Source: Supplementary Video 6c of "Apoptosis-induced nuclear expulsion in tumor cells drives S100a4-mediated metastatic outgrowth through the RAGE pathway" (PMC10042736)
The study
The authors treat cultured tumour cells with drugs that cause cell death, film the chromatin of the dying cells, and test what the enzyme Padi4 (which citrullinates histones) and the caspases contribute. They also study metastasis in mice.

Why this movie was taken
It is one of a set of four (6a to 6d) comparing EO771-LMB mouse mammary tumour cells with or without Padi4 and with or without caspase-3 knockdown. By the caption and file order, this one shows Padi4 knockout cells with caspase-3 intact; no label in the frames confirms the genotype. Cells are serum-starved and treated with navitoclax, a BCL-2 inhibitor used to induce apoptosis. Green is H2B-GFP, a tagged histone marking chromatin; nothing else is labelled. Single panel, 60 frames, with a printed clock running from 00:00 to 11:48 h:min, so about 12 min per frame. No scale bar is visible, and the objective used for this movie is not stated.

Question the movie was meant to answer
What happens over time to the chromatin of cells that lack Padi4 but keep caspase-3 when they are exposed to navitoclax?

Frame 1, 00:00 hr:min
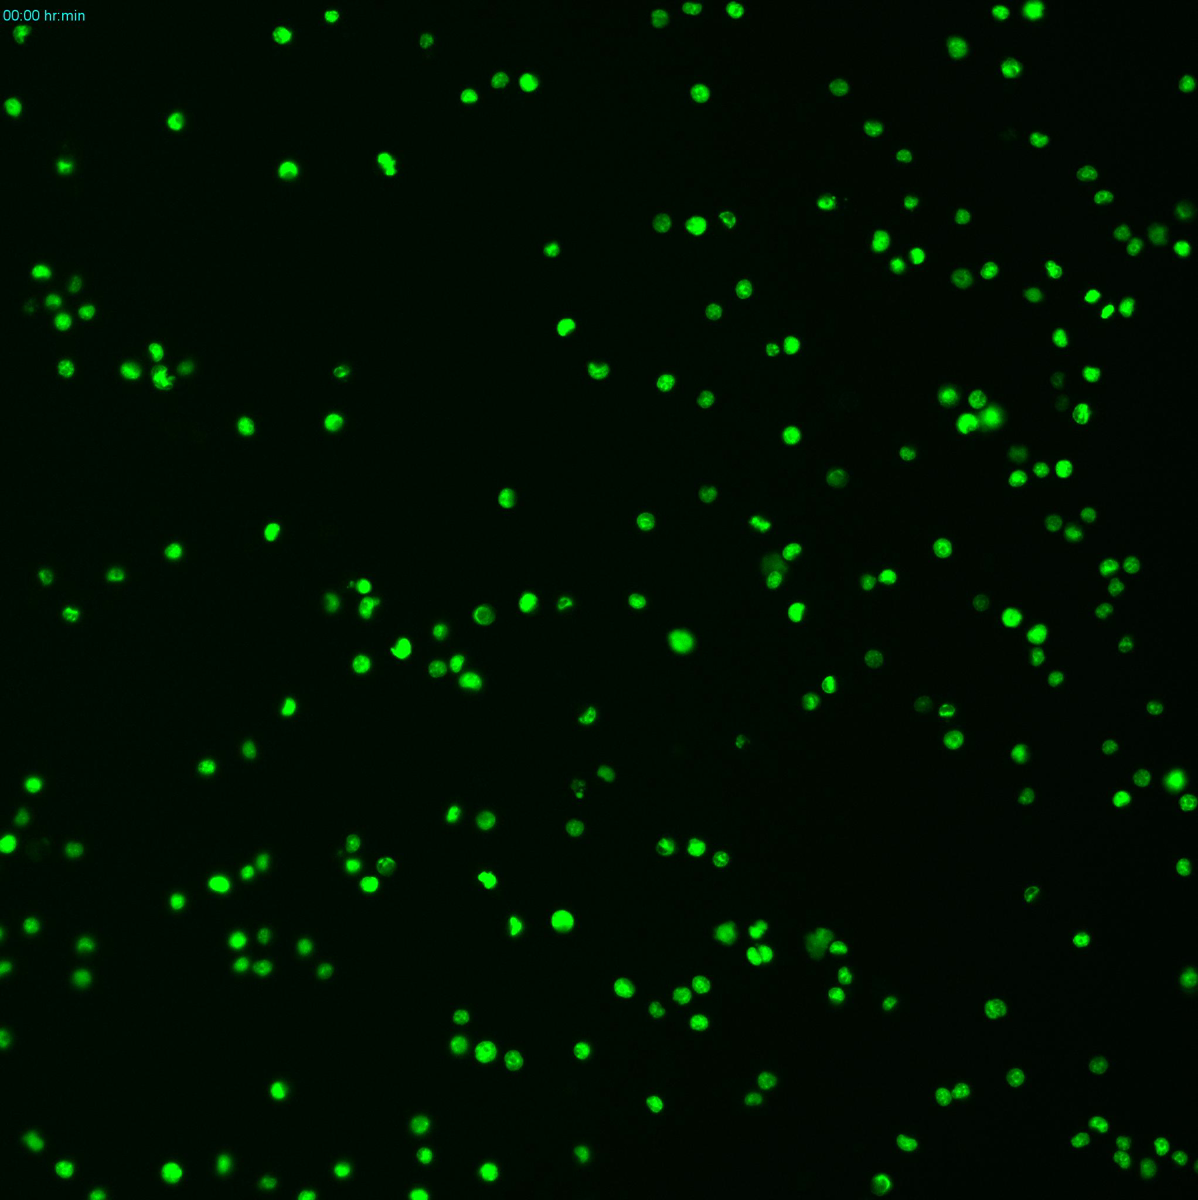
These are mouse mammary tumour cells whose chromatin carries H2B-GFP, so each bright body is the DNA of one cell, while the cytoplasm, membranes and caspase activity go unseen. Navitoclax occupies BCL-2 and its relatives BCL-XL and BCL-w, which normally restrain BAX and BAK. Once these are freed, mitochondria leak cytochrome c and caspase-9 activates caspase-3. In other cells caspase-3 then releases the nuclease CAD and cleaves nuclear proteins, so chromatin is cut, condenses and breaks up. Padi4 could push the other way: converting histone arginines to citrulline removes positive charge and loosens DNA, as in neutrophils casting chromatin traps. If the file order holds, these cells lack Padi4 but keep caspase-3, so the film asks whether dying chromatin stays compact or still expands.

At clock zero the population is mixed. Most nuclei are separate, compact and rounded, and many keep a mottled interior, consistent with chromatin still organised within an intact nucleus. Others are notched, crescent-shaped or uniformly intense, and a few are broken into small pieces, so some cells are probably already dying. Intensity alone cannot prove condensation, because reporter expression and focus differ between cells. I see no broad chromatin clouds, though a few dim, blurred patches are ambiguous.

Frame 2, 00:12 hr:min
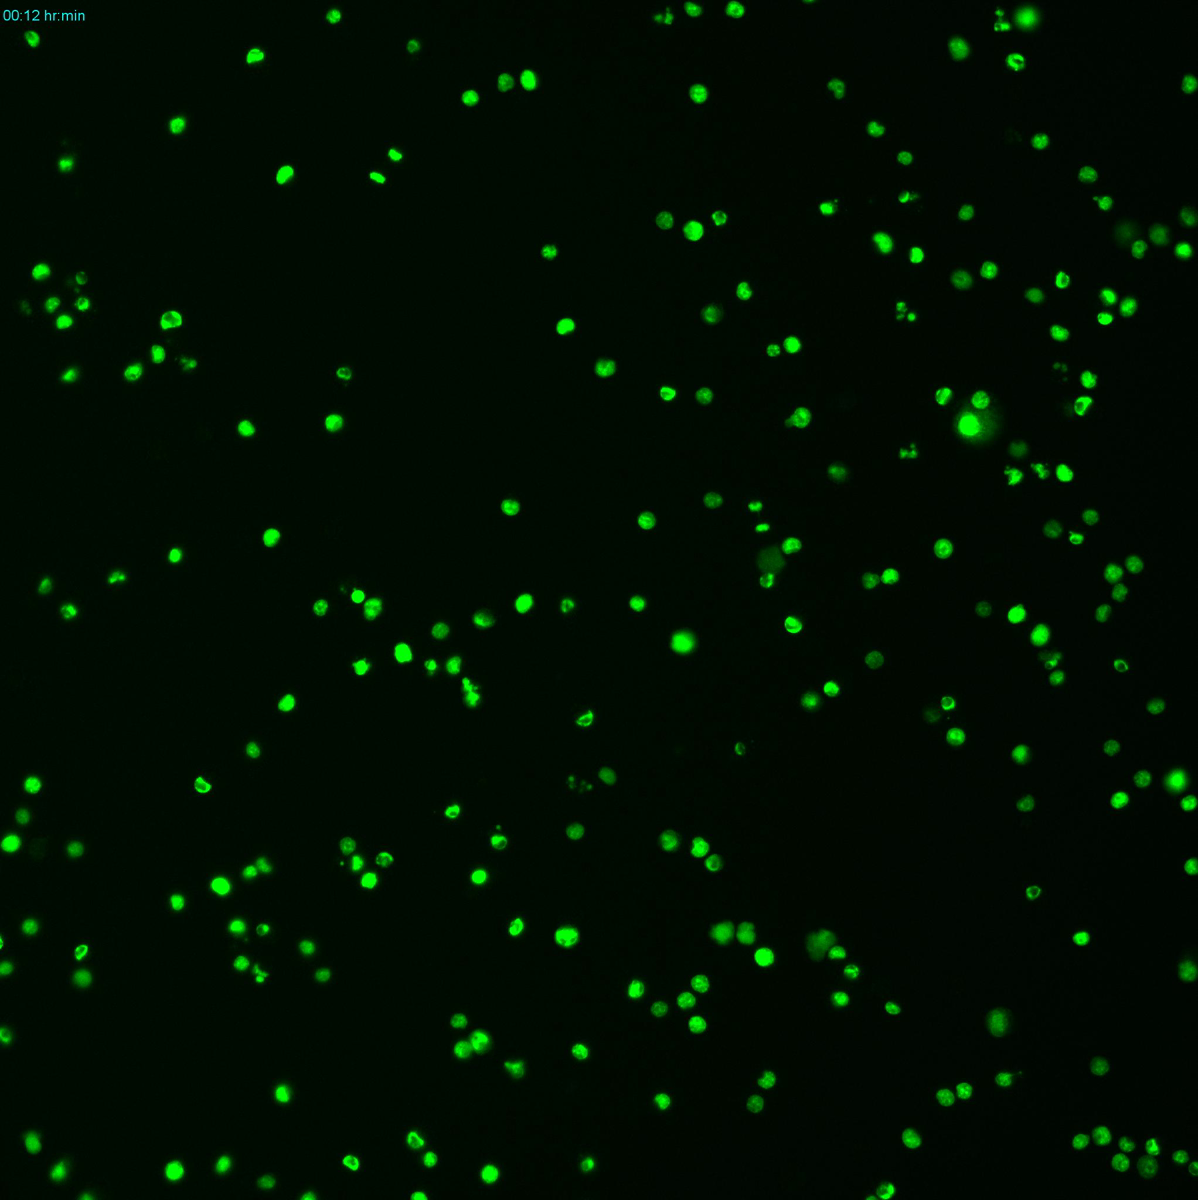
Apoptosis has reached the nucleus in a further subset of cells, and each breaks up fast: several nuclei that were single rounded bodies at clock zero are now clusters of separate compact pieces. One already broken nucleus has its pieces spread further apart. Other nuclei have become crescents or rings with a dim centre, as if chromatin has gathered at the nuclear edge. In other apoptotic cells this marginal condensation precedes fragmentation, with caspase-3 freeing CAD and cutting lamins. That sequence probably operates here, although caspase activity is unseen and tilt or focus could make some crescents.

Neighbours keep mottled, rounded nuclei, so cells are out of step, perhaps because each crosses the mitochondrial threshold at its own time. Two bilobed bodies have each become a pair of short bars, which could be late mitosis rather than death. The dim, blurred patches have not clearly enlarged, and I see no convincing chromatin expansion yet.

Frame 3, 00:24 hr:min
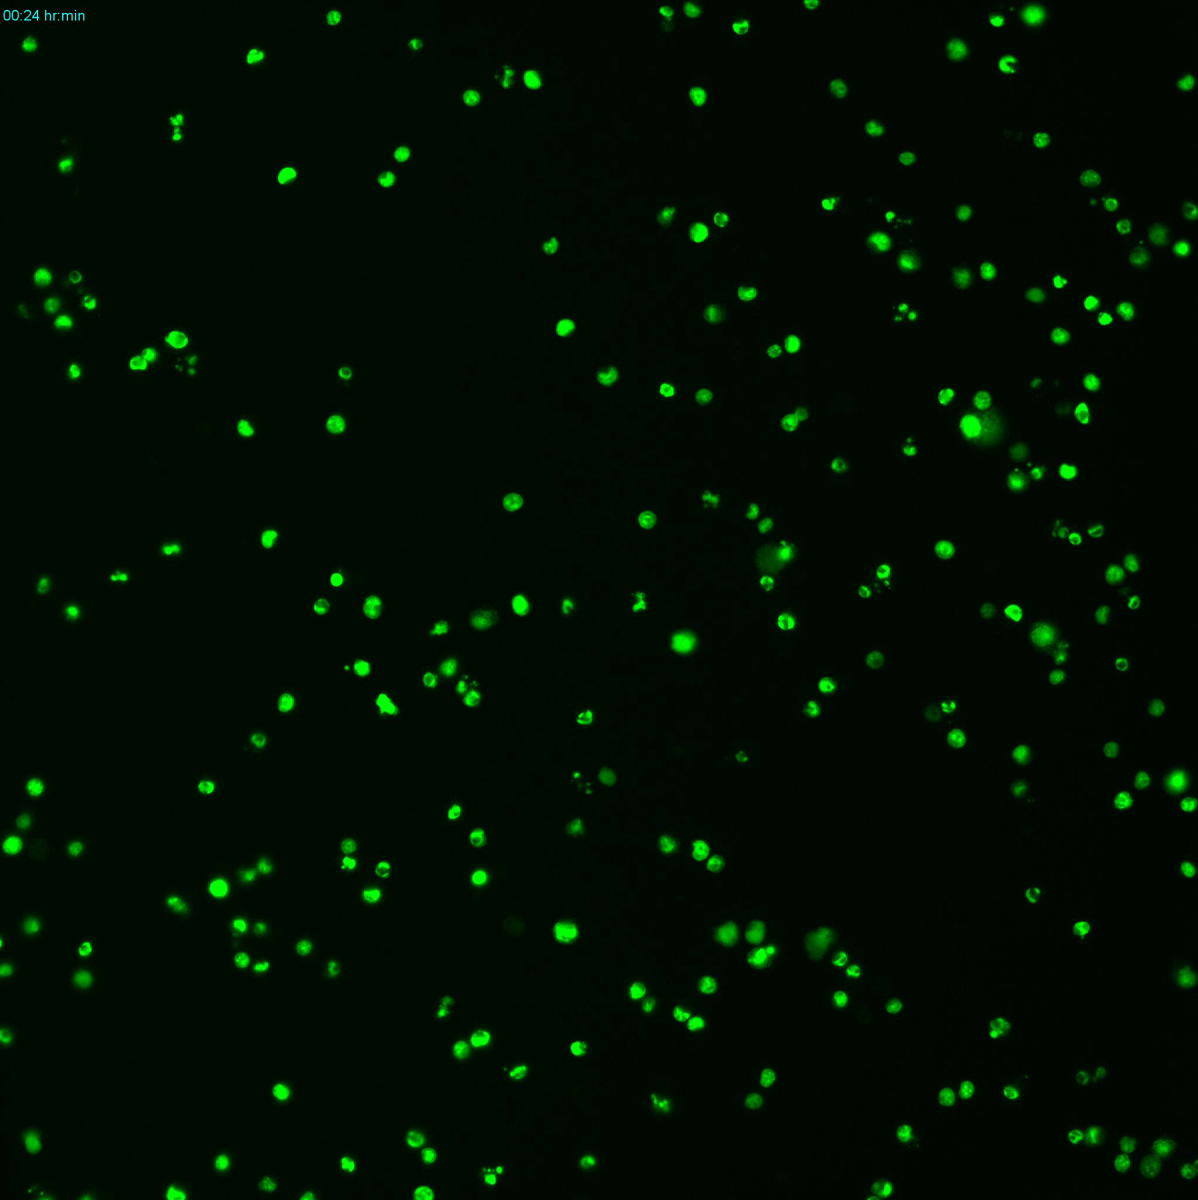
Apoptotic fragmentation continues cell by cell, and the first credible chromatin expansion may now be visible. Several nuclei that were single rounded bodies 12 minutes ago are clusters of pieces, while crescents and rings persist in others. Marginal condensation is therefore not always brief, and some nuclei may pass through it between frames.

One compact, ring-like nucleus in the lower middle is replaced at the same place by a much fainter, wider disc. Its chromatin may have decondensed and spread as the nucleus swelled or ruptured, diluting H2B-GFP. Loss of focus is a serious alternative, although neighbours stay sharp. A few other nuclei look broader and softer. If these are real expansions in Padi4-null cells, decondensation would not strictly require Padi4, but one frame cannot settle that.

Both pairs of short bars have rounded up as separate nuclei, which strengthens late mitosis: their chromatin is probably relaxing into daughter nuclei, so some cells still divide under navitoclax.

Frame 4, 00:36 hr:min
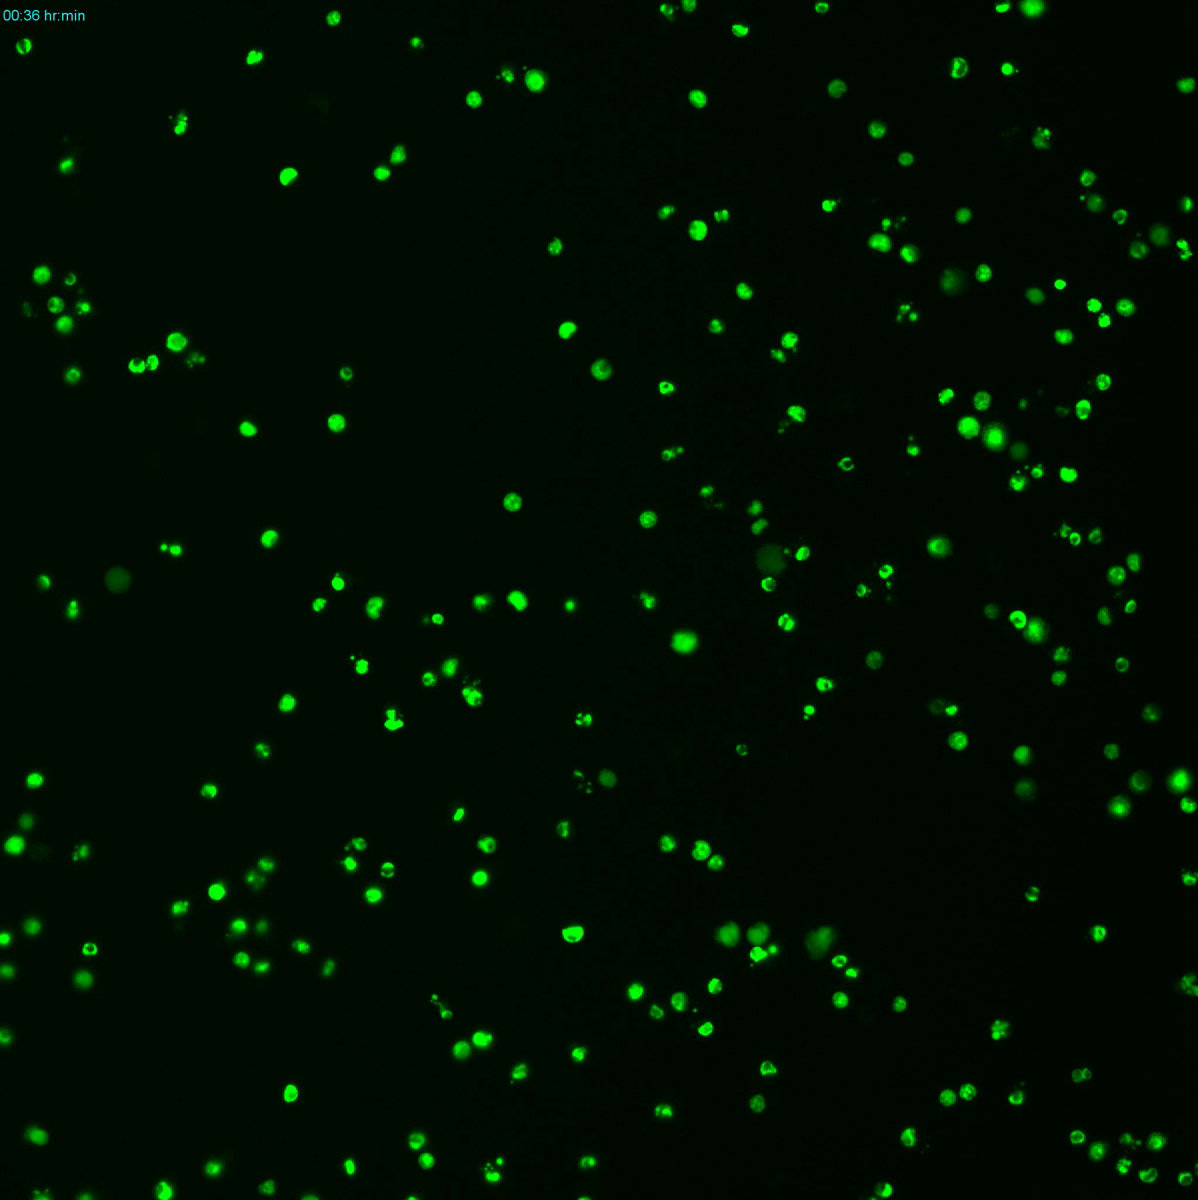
Chromatin expansion now has a stronger example, and it follows condensation. At the left, a compact, lobed nucleus has become a dim, even disc, wider than its neighbours, within one 12-minute step. Its fairly smooth outline and the sharp nuclei nearby make defocus less likely. The condensed lumps have probably come apart and spread through a swollen cell body, perhaps as the membrane fails and water enters. The disc beside a bright nucleus near the centre is now rounder and more even. The faint disc reported at 00:24 has disappeared, so its chromatin may have dispersed or drifted out of focus. If the genotype is as captioned, such spreading can occur without Padi4, though it remains rare.

Condensation and fragmentation still dominate. A notched nucleus has split into about four pieces, a bilobed one has separated into two, and a large rounded one now has a flattened, cap-like shape, consistent with chromatin collapsing to one side. Many neighbours remain rounded and mottled, so death stays asynchronous.

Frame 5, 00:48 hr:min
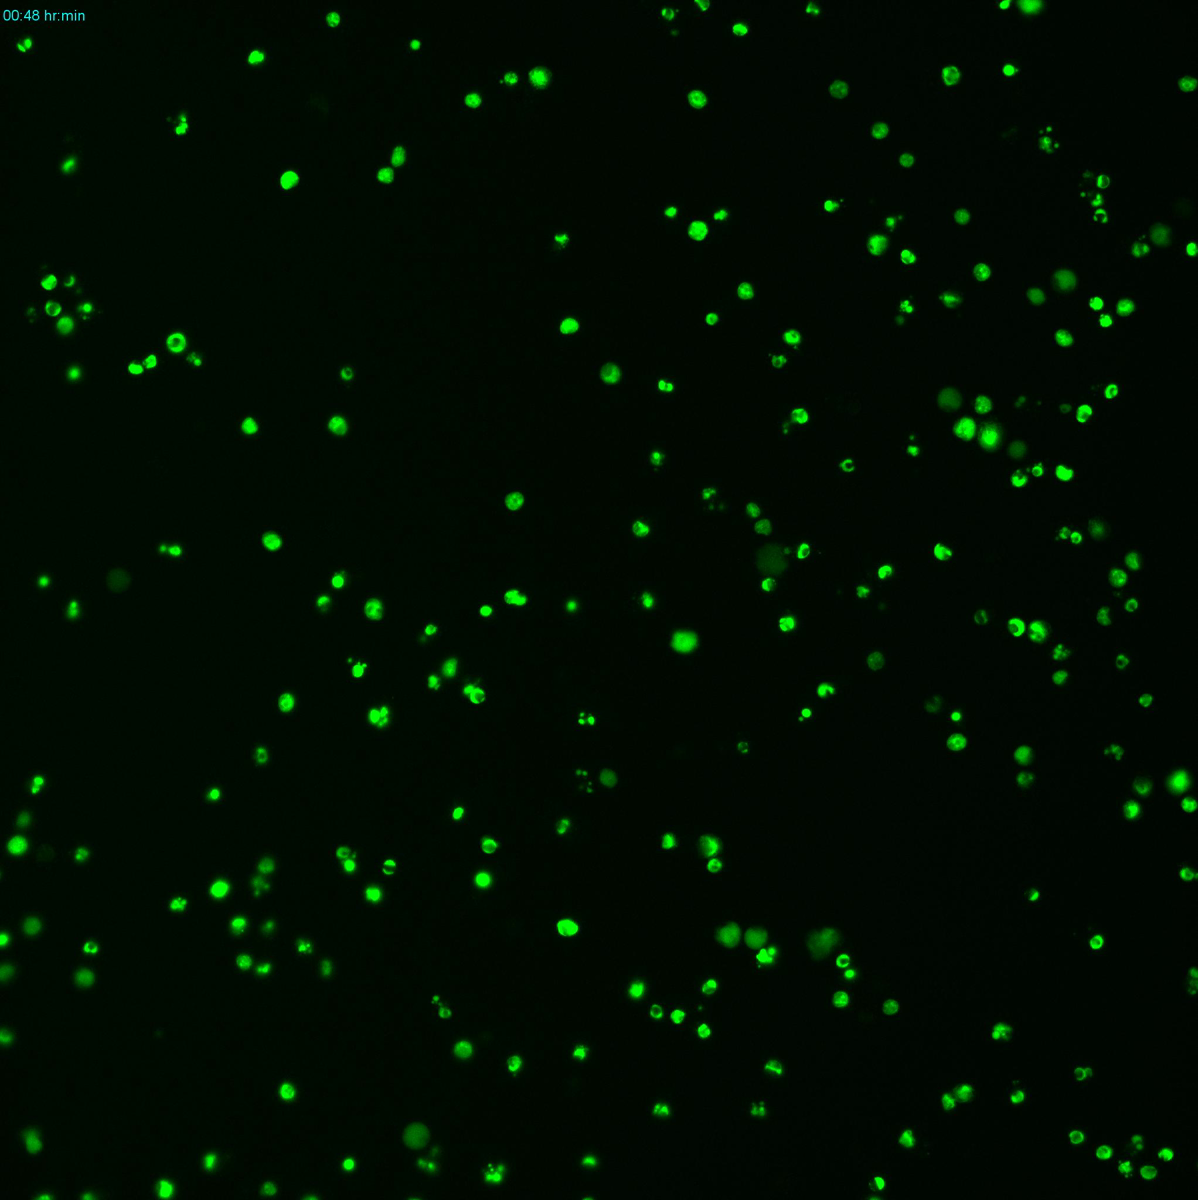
Chromatin expansion is recurring, with at least four further credible cases in this one 12-minute step. Near the bottom edge, one of two adjacent bright nuclei has become a wide, dim, even disc while its partner breaks into pieces, so neighbouring cells take different nuclear routes. At the right, a lobed nucleus, a small, intense one and a third, brighter one above them are each replaced by broader, fainter bodies, although drift or focus could explain one of these. The left disc keeps almost its full width but loses about two fifths of its signal, suggesting that H2B-GFP chromatin is leaking out; the disc near the centre persists. Swelling after membrane failure remains my guess, since membranes are unlabelled.

Fragmentation is still more common: a rounded nucleus near the lower centre and a pair at the upper right are now clusters of pieces. A bright lobed nucleus at the lower centre has gone except for a barely visible patch in the same place, which favours rapid dispersal and loss of its chromatin over detachment.

The cap-shaped nucleus reported at 00:36 is now a filled oval, so that shape probably reflected cell rotation rather than chromatin collapse.

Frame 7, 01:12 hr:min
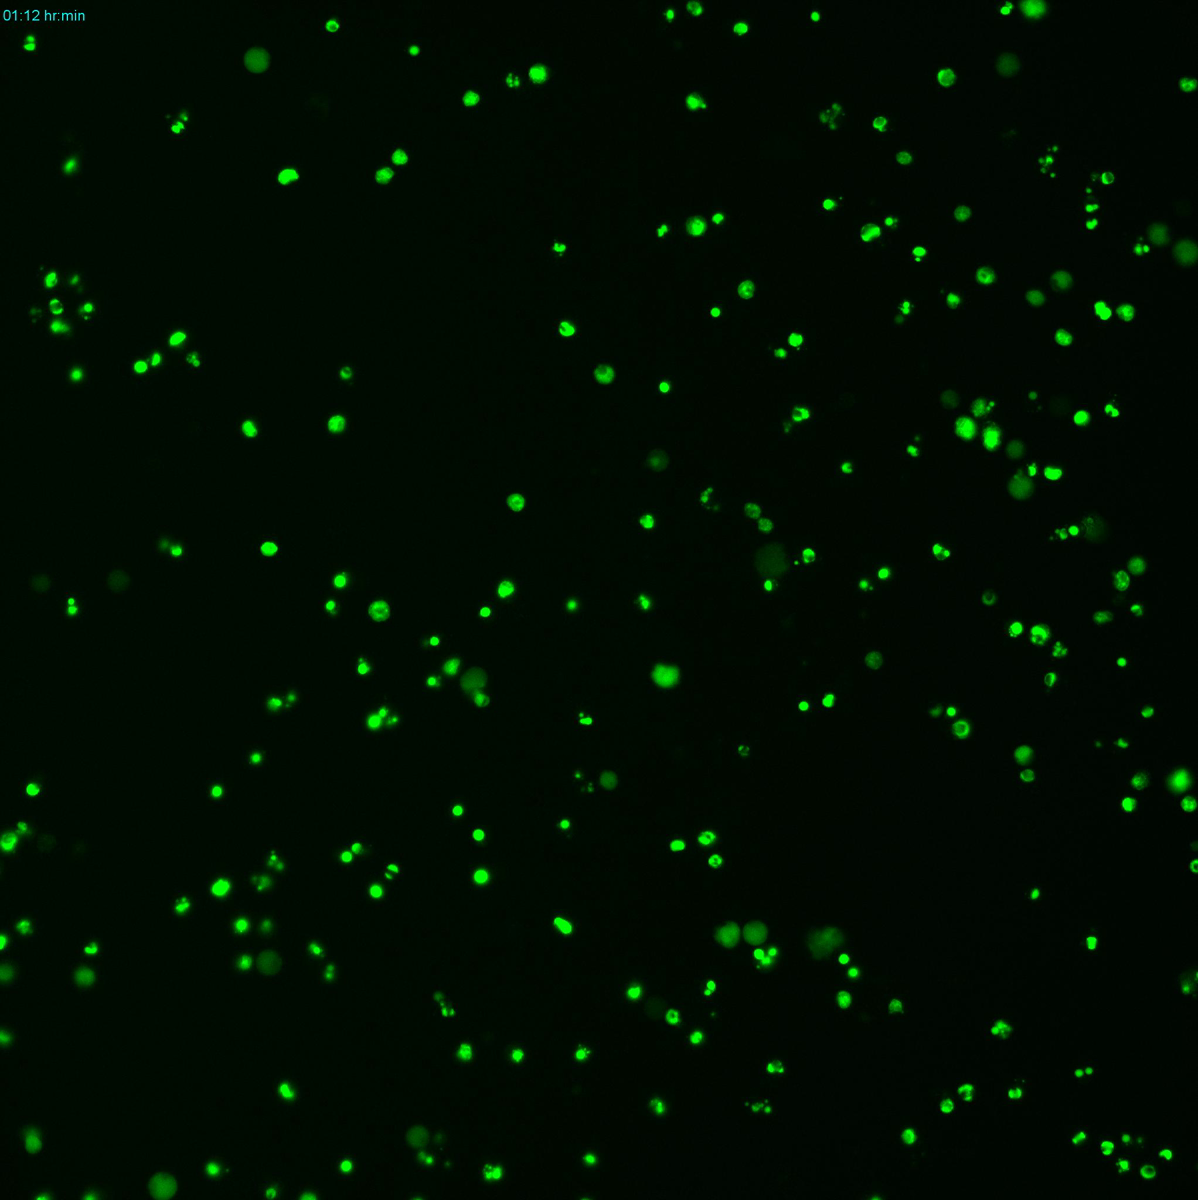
Chromatin expansion is no longer rare: about eight more condensed nuclei have become wide, dim discs since 00:48, spread across the field. Two on the left, one near the top and one further down, had already converted by 01:00. Most of the others, including a crescent-shaped nucleus at centre right and one at the bottom left edge, still held compact chromatin then and are discs by 01:12. The condensed stage can therefore last several frames, whereas its loss takes under 12 minutes, which suits an abrupt rupture better than gradual unwinding. The lower-left disc fades soon after forming, probably as chromatin fragments or H2B-GFP thin out or leak. If the captioned genotype is right, Padi4 is not required for this dispersal, which may be secondary lysis after apoptosis.

Condensation continues elsewhere. Several rings and crescents have become small, uniformly bright bodies, consistent with marginal chromatin collapsing into a pyknotic mass, though rotation could contribute. A rounded nucleus at the upper right breaks into a loose cluster, while some neighbours stay rounded and mottled.

